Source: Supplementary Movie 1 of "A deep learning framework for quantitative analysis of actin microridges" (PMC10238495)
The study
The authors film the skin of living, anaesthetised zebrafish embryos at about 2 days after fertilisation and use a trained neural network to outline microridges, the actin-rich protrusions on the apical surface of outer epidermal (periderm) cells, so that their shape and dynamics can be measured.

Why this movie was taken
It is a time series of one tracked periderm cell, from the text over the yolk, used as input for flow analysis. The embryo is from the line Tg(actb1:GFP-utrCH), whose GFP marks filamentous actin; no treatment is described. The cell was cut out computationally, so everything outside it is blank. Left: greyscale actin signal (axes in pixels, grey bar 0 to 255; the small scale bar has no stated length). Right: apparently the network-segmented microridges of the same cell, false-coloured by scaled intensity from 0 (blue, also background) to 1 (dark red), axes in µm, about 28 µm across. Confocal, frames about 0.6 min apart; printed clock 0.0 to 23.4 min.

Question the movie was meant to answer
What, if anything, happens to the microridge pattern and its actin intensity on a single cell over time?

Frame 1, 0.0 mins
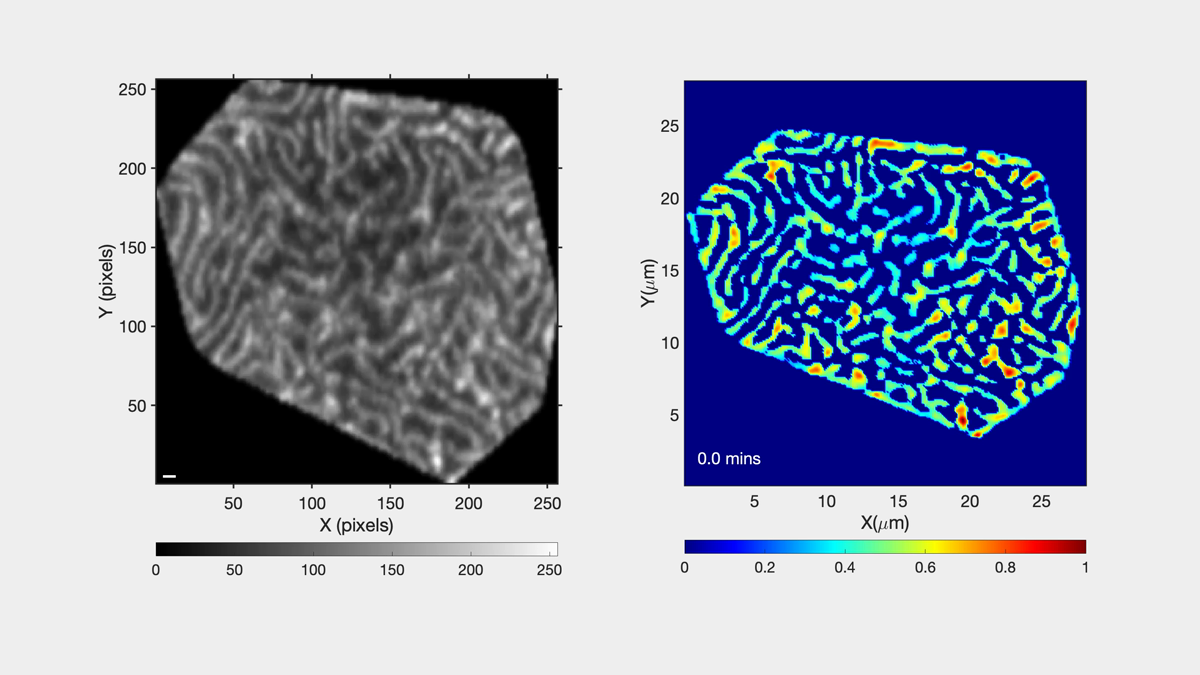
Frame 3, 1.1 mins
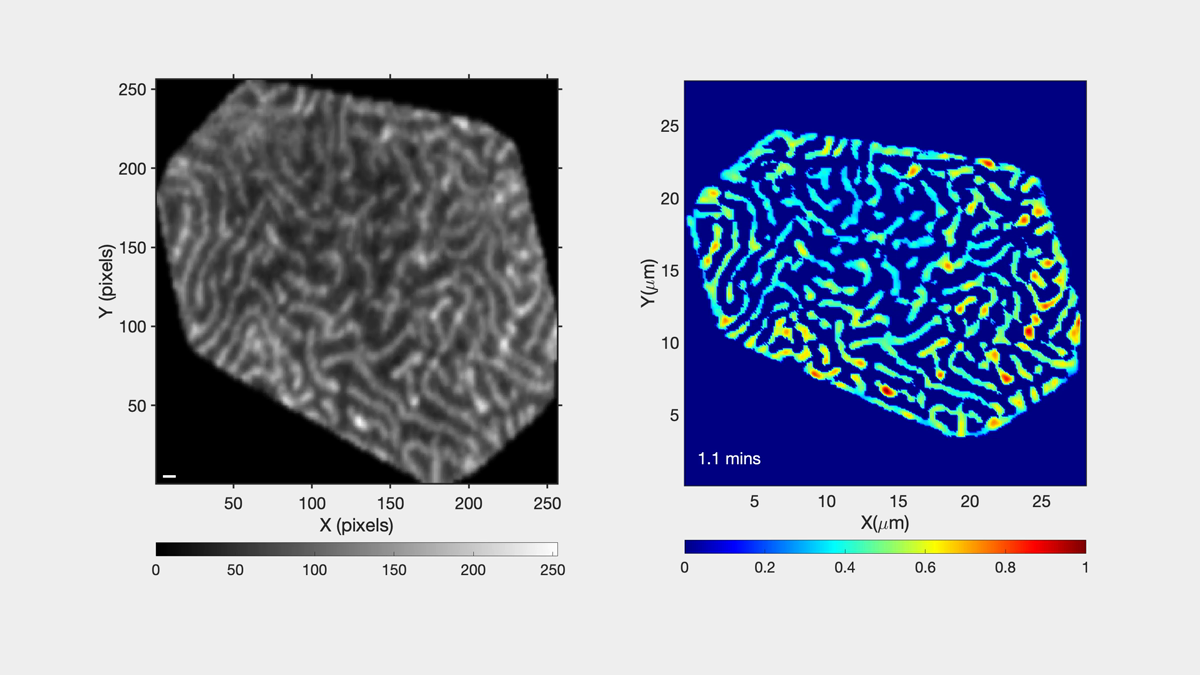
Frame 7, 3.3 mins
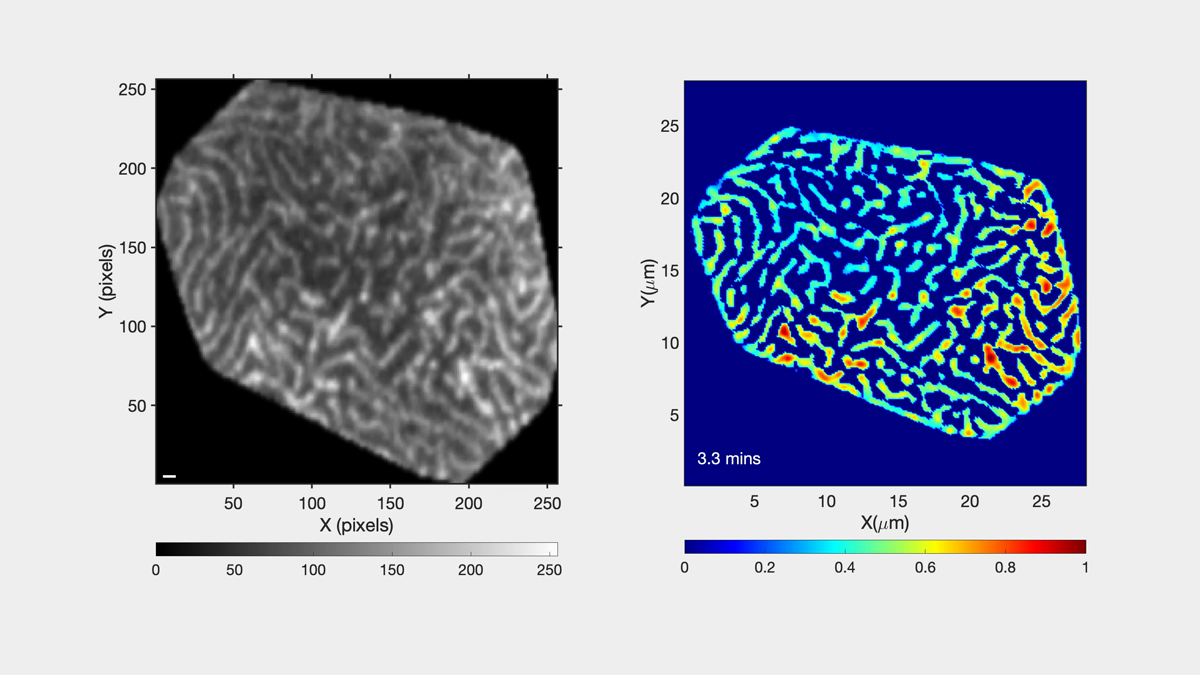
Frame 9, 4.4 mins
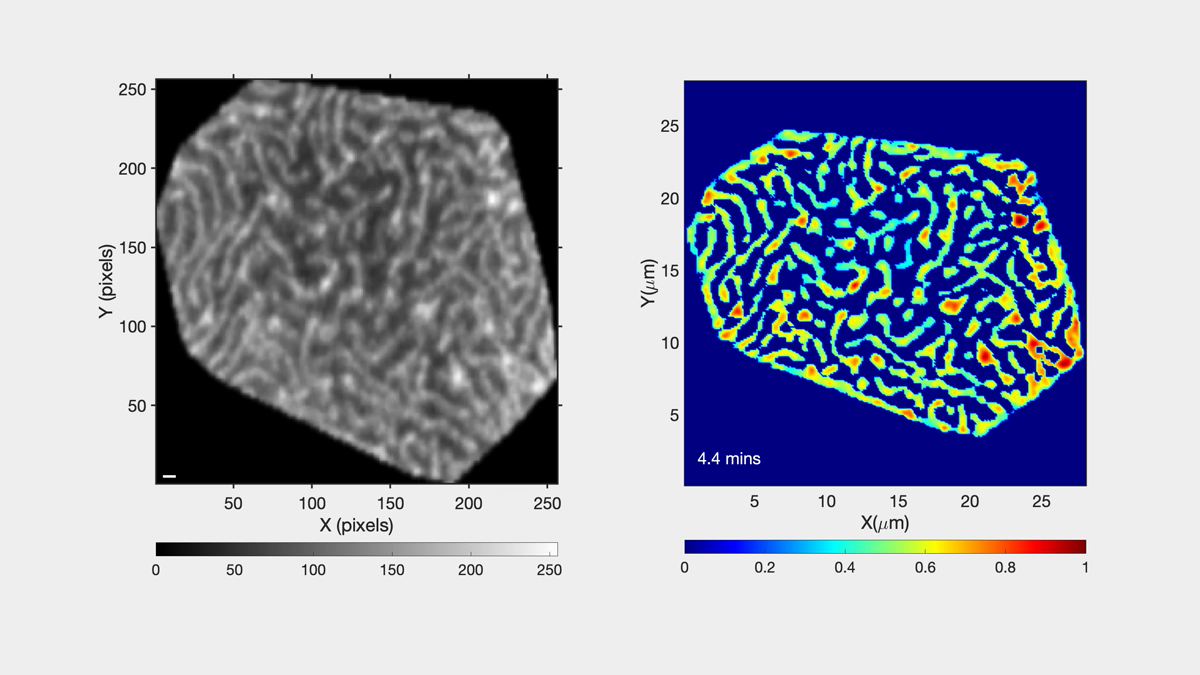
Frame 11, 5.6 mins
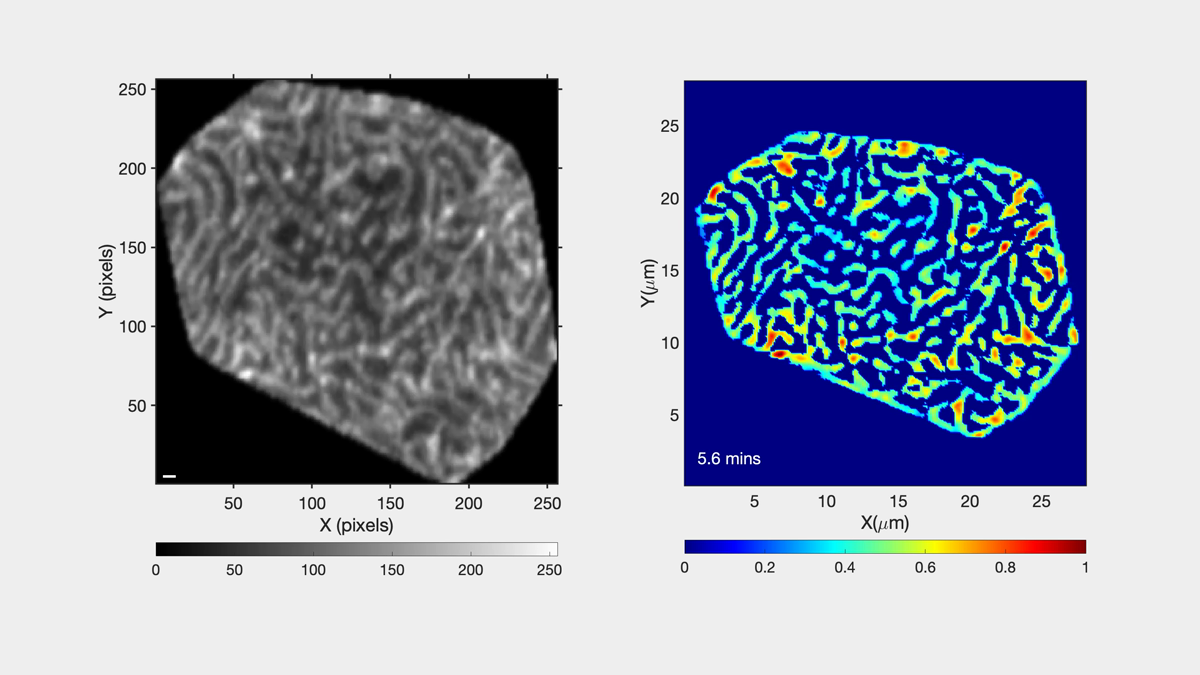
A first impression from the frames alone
The printed order is exactly what a text sort of file names would give, so any flow measured in this order contains false whole-cell jumps. Seen: frames 11, 22, 33 and 38 do not fit their neighbours but fit one another. Frames 38-43 continue that series, and 43 leads into 1. Inference: if names sorted as 10-19, 1, 20-29, 2, 30-39, 3, 40-43, 4, 5-9, all 43 positions are explained: frames 11, 22, 33 and 38-43 are true images 1-9. The background says the series was input for flow analysis. If the analysis used this order, velocities, lifetimes and intensity fluctuations would be inflated at the seams and trends scrambled. If only the movie was mis-sorted, the published numbers are unaffected.

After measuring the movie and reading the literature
Movie frames, and one flow movie, are misordered
The published movie of one fish skin cell shows its 43 frames in the order a computer gives when it sorts file names as text (10 to 19, then 1, then 20 to 29...), and the paper's flow movie of that cell was calculated in the same wrong order, although flow strength in it is not visibly higher at the false jumps.

Microridges on a periderm cell bend, merge and break over minutes, so each image should resemble its true neighbours most. I used that as a clock. Allowing small local shifts, because the crop jitters, I compared ridge patterns in every pair of frames. Inside blocks, successive frames match at 0.81-0.88. At seven joins, around frames 11, 22 and 33 and at 37-38, the match falls to 0.41-0.47. Yet 11 matches 22, 22 matches 33, 33 matches 38, and 43 matches 1, all at 0.83-0.86. A search given only the similarities recovered 43 of 43 positions as a text sort predicts (10-19, 1, 20-29, 2, 30-39, 3, 40-43, 4, 5-9); reading direction is set by the rule. Similarity then decays smoothly with time gap (rho -0.95, against -0.41 printed). Other sort rules fail. The one other cell, flank Movie 2, follows the same rule (-0.90 against -0.42), although a blind search there swapped one adjacent pair.

Did the error reach the analysis? Movie 3a carries the same frames in the same order (43 of 43), and Movie 3b plots flow from them. I fitted an approximate Lucas-Kanade model on frames away from the seams, then asked which pair of images best explains each published map. The printed previous and next frames ranked first of 1,806 pairs in 30 of 30 within-block frames and 10 of 11 seam frames, second in the other; true neighbours fit poorly at seams (median r 0.22 against 0.68). So the flow in Movie 3b, one cell, was computed in the wrong order. Whether Table 1 and Supplementary Fig. 4 were too is untested; the paper says Movies 1 and 2 were the input, so I think it likely for these two of nine cells.

The first reader's predicted inflation is not seen in the published flow: |D| is 0.0369 at seams and 0.0373 elsewhere (p 0.91, n 11 and 30), though a modest effect is not excluded. In my own re-implementation speed does not depend on order, but divergence does slightly: 0.667 corrected, 0.691 printed, 0.698-0.747 shuffled. Averages may therefore change little, but strain time courses for this cell, read with others as periodic fluctuations, should be recomputed if made this way.

The figures and supplement seen do not mention the order, and no correction was found. This is a processing error, not new biology. The file-name cause is inferred; raw timestamps or names would settle it.

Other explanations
1. Real sudden remodelling or twitching of the cell. Against: the odd frames match each other in series at 0.85-0.86, and frames 10 and 12 match across the odd one at 0.85. Below 1%.
2. Focus, z-slice selection or crop jitter. It exists, lowers raw correlation and may explain Movie 2's weak last pair (12-13, 0.66), but cannot make 43 lead into 1 or 11 into 22. Below 1% as the cause.
3. A splice of two recordings, or another shuffle. Against: smooth decay of similarity after re-sorting (rho -0.95); zero-based and dot-separated sorts fail in both cells. About 2%.
4. Only the display movie was mis-sorted and the flow analysis was correct. Against: 10 of 11 seam frames of Movie 3b (one cell) rank the printed pair first. About 4% for Movie 3b; about 15% for the table and Supplementary Fig. 4, which I could not test.

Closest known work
Nearest opened paper: the source, PMC10238495 (keyword passages and one offset): same movies and flow analysis; does not report the order error. Left as new: the misorder itself (2 of 2 cells examined) and that the flow of Movie 3b used it (1 cell).
PMC4309568 (opened by keyword passages): GFP-UtrCH time-lapse of zebrafish microridges that bend, merge and break. Same structures and real remodelling; no frame-order issue.
PMC4895443, PMC6704121, PMC7535935: titles and abstract openings only.
Searches for temporal reordering, a correction to the source, and file-sort errors found nothing on this case. Text sorting of unpadded numbers is a familiar pitfall (general knowledge), so only this instance is new.

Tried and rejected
Results against or limiting my reading:
- Raw correlation does not reveal the order.
- Movie 2: a small search window failed to recover the order blind; the wide window recovers it except for one adjacent swap that scores slightly above the rule; last pair weak, 0.66.
- First flow fit (two frames, strict divergence): r only about 0.09. The model that works (r 0.71) was chosen from many settings and weights almost only gradients of the y-velocity, so the panel may not be the stated divergence or my decoding is incomplete; Fig. 5e also looks unlike Movie 3b's first frame. I make no claim on this.
- One seam frame (10) ranks the printed pair 2nd.
- My earlier wording that flow strength is 'nearly blind' to time order is withdrawn as too wide. In my re-implementation mean speed does not separate orders (printed 1.955, corrected 1.934, shuffled 1.86-2.01), but mean |divergence| does: 0.691 printed, 0.667 corrected, 0.698-0.747 shuffled; and seams are about 5% above within-block (0.714 against 0.682). Published |D| shows no seam excess.
- Trends in intensity, ridge number and length: weak in both orders (|rho| at most 0.27).
- Movie 3b frame 1 has larger |D| (0.064 against 0.037) and fits a blank previous frame, a probable start-up effect.

